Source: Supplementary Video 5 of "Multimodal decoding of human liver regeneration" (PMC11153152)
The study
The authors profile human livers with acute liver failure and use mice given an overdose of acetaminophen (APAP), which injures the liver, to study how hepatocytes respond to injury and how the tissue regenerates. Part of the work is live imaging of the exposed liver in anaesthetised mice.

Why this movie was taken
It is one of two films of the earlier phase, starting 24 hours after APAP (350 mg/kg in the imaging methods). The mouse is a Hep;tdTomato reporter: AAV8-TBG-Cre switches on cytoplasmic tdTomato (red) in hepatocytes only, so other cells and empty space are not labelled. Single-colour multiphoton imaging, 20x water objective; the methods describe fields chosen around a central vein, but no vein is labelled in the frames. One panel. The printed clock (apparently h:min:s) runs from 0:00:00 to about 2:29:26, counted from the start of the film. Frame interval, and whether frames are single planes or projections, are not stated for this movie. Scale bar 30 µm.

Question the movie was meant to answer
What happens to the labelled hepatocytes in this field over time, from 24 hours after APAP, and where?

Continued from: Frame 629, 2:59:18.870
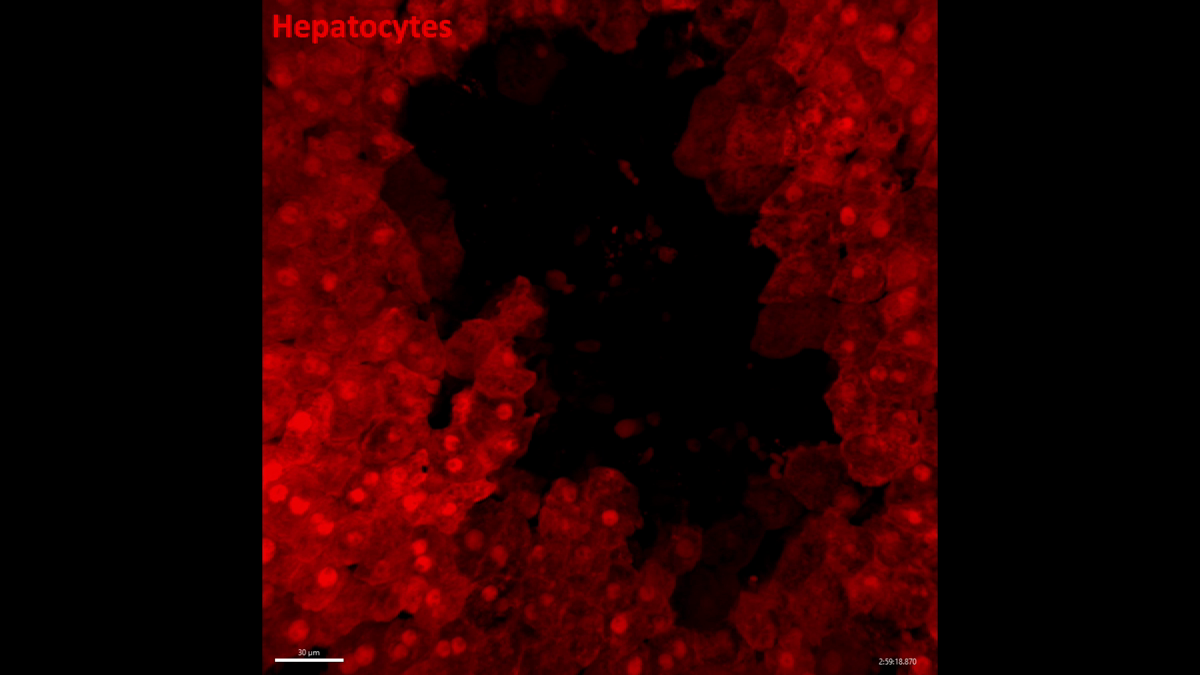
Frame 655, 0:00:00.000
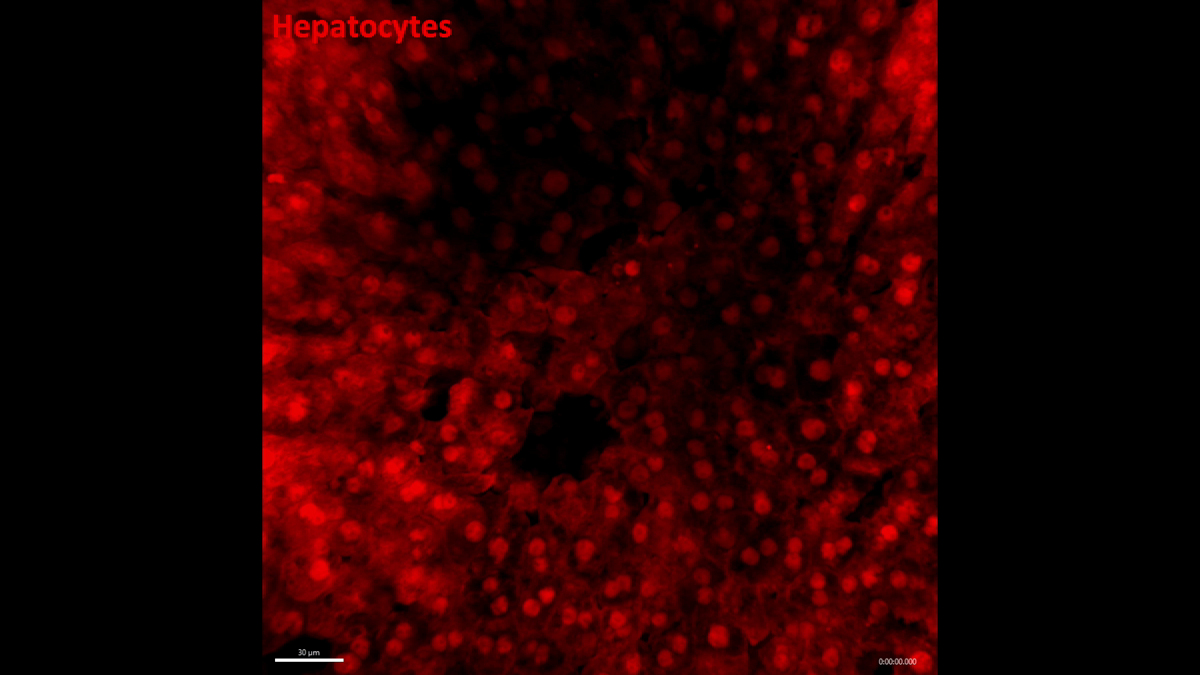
No new biological time passes; the film runs to at least 4:09 and restarts, so the full tissue at 0:00 is the starting state.

This pass separates rounding from lethal failure among lower-margin hepatocytes. The brighter cell with the domed edge keeps its nucleus, tdTomato and outline to 4:09, over an hour longer than I had followed it, so doming does not commit a cell to die. The dim cell nearby stays angular through 3:49 and rounds by 4:09, as the ghost touching it disappears. Lost mechanical support probably explains that timing, while its continued loss of tdTomato is the better sign of a failing membrane. A beaded strand on its free edge dwindles to specks meanwhile, perhaps shed membrane or a dead neighbour's residue.

The elongated body in the upper wound keeps separating and rejoining. It is a bead beside a short rod at 3:29, three separate beads at 3:39 and touching beads again at 4:09, so a deformable phagocyte or debris tilting through the imaged depth remains the better fit.

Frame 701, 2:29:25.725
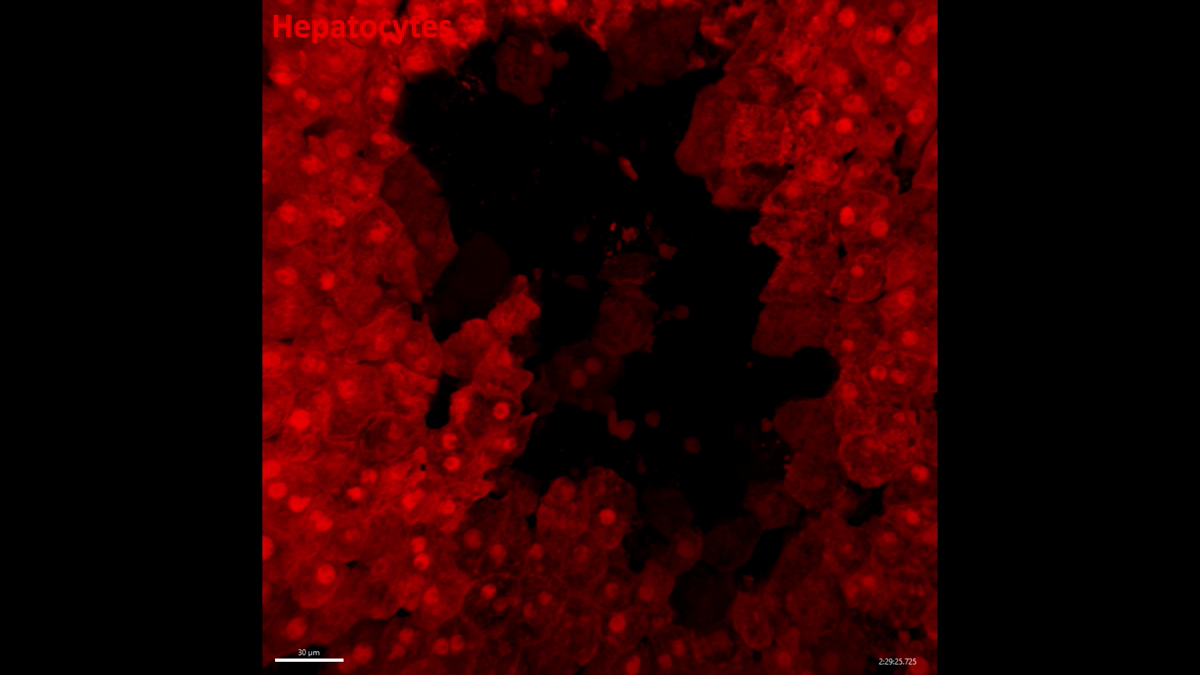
No new biological time passes, but this pass clarifies the cell just above the island that seemed to condense. Bright fragments already line its upper edge by 0:20 to 0:30, while both its nuclei are intact, and the pair still sits inside an outlined cell at 0:50. A hepatocyte that died earlier next door, or phagocytes carrying tdTomato, are likely sources of the fragments.

By 1:00 a single, somewhat brighter oval, about the area of one nucleus, lies where the two nuclei were, beside an even haze, and the cell around it has paled. One nucleus may have released its tdTomato while the other persisted or condensed. At 1:20 a body of similar size and brightness lies about 12 µm away at the cell's far corner, probably the same one; it then shrinks and dims through 1:40. A nucleus displaced as its cell collapses would fit, as would a moving phagocyte.

The fragment cluster, in contrast, stays nearly in place to 2:29, although its pieces rearrange. tdTomato is probably enclosed there by intact membrane, whereas many exposed nuclei lose it within tens of minutes.

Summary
Hepatocytes rich in CYP2E1, normally near central veins, convert acetaminophen to NAPQI. Once glutathione runs out, NAPQI cripples mitochondria, and the cells die mainly by oncotic necrosis (PMC11381522). Here, 24 hours after overdose, hepatocytes are still being lost. At 0:00 the central cells are pale but keep visible nuclei. Many nuclei fade by 0:30, partly alongside a probable depth shift, and separate empty patches join by about 1:10. The wound opens into the original gap by 2:00. The bridging island then fails, its binucleate hepatocyte disappearing between 2:39 and 2:49. The unlabelled area grows from about 14,000 µm² at 1:20 to 21,000 at 3:00 and 24,000 at 4:19, when it is about 260 µm long.

Cells typically pale in place, often lose nuclear contrast, then vanish within 10 to 20 minutes. Slow leakage of tdTomato followed by membrane rupture probably explains this. Brighter flank hepatocytes mostly keep their nuclei and positions, probably because they made less NAPQI or retained more reserve. The footage is 27 time points, about 10 minutes apart, repeated many times, so each apparent refilling is a restart, not regeneration.

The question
Labelled hepatocytes are progressively lost from the pale middle, then from the island and dim edge cells, while most brighter flank cells remain. The wound grows with no net closure through 4:19, the loop's true end; 2:29 is only where the last viewed stretch stops. The frames at 0:00, 1:29, 2:29, 2:49 and 2:59 show this clearly, and 4:19 extends it. Brightness and focus shift across the field between 2:29 and 2:39, so fading confined to that step is weak evidence, but cells lost then do not return.

The movie answers what happens to the label and where within this field, but only partly what happens biologically. It does not prove death, its mechanism or a pericentral location, because no death marker or vessel is labelled. Unlabelled corpses may fill the "empty" space. The companion 24-hour film, captioned as centrilobular necrosis, shows the same opening over the same clock. In the 36 to 42 hour film of the same reporter, dark space instead shrinks over hours of imaging, so imaging alone does not inevitably open tissue. Without an uninjured imaged control, laser damage to already weakened cells cannot be excluded.

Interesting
First, hepatocytes can stay pale but outlined for an hour or more, then vanish abruptly. A lower-margin cell holds a steady, low tdTomato level from about 1:30 to 3:29 and is gone ten minutes later; the upper right cluster dims from 2:29, creeps a few micrometres outward and collapses after 4:09. This may be a window of leaky but possibly rescuable injury. I am fairly confident of the timing, less of the mechanism. A membrane-impermeant dye plus a mitochondrial potential probe, with late N-acetylcysteine or a mitochondrial protectant, would test it.

Second, some neighbours fail nearly together (4:09 to 4:19), while others bordering empty space survive. Shared injury or gap-junction signals could explain the clusters. My confidence is low, as few cells are involved. Testing whether loss is more clustered than chance, with connexin 32 blockade and CYP2E1 mapping, would separate these.

Third, a strand below the island withdraws by 2:00, just after the hepatocyte it reached collapses, then a brighter rod re-extends, bends and becomes a compact oval (2:10 to 2:49) that keeps its brightness to 4:19. It could be a phagocyte carrying tdTomato or a recoiling hepatocyte fragment. Monocytes, macrophages and neutrophils do gather in centrilobular necrosis after acetaminophen (PMC5451509). I am confident it changes shape, not of its identity. Labelling macrophages and neutrophils in a second colour, with depth stacks, would decide.

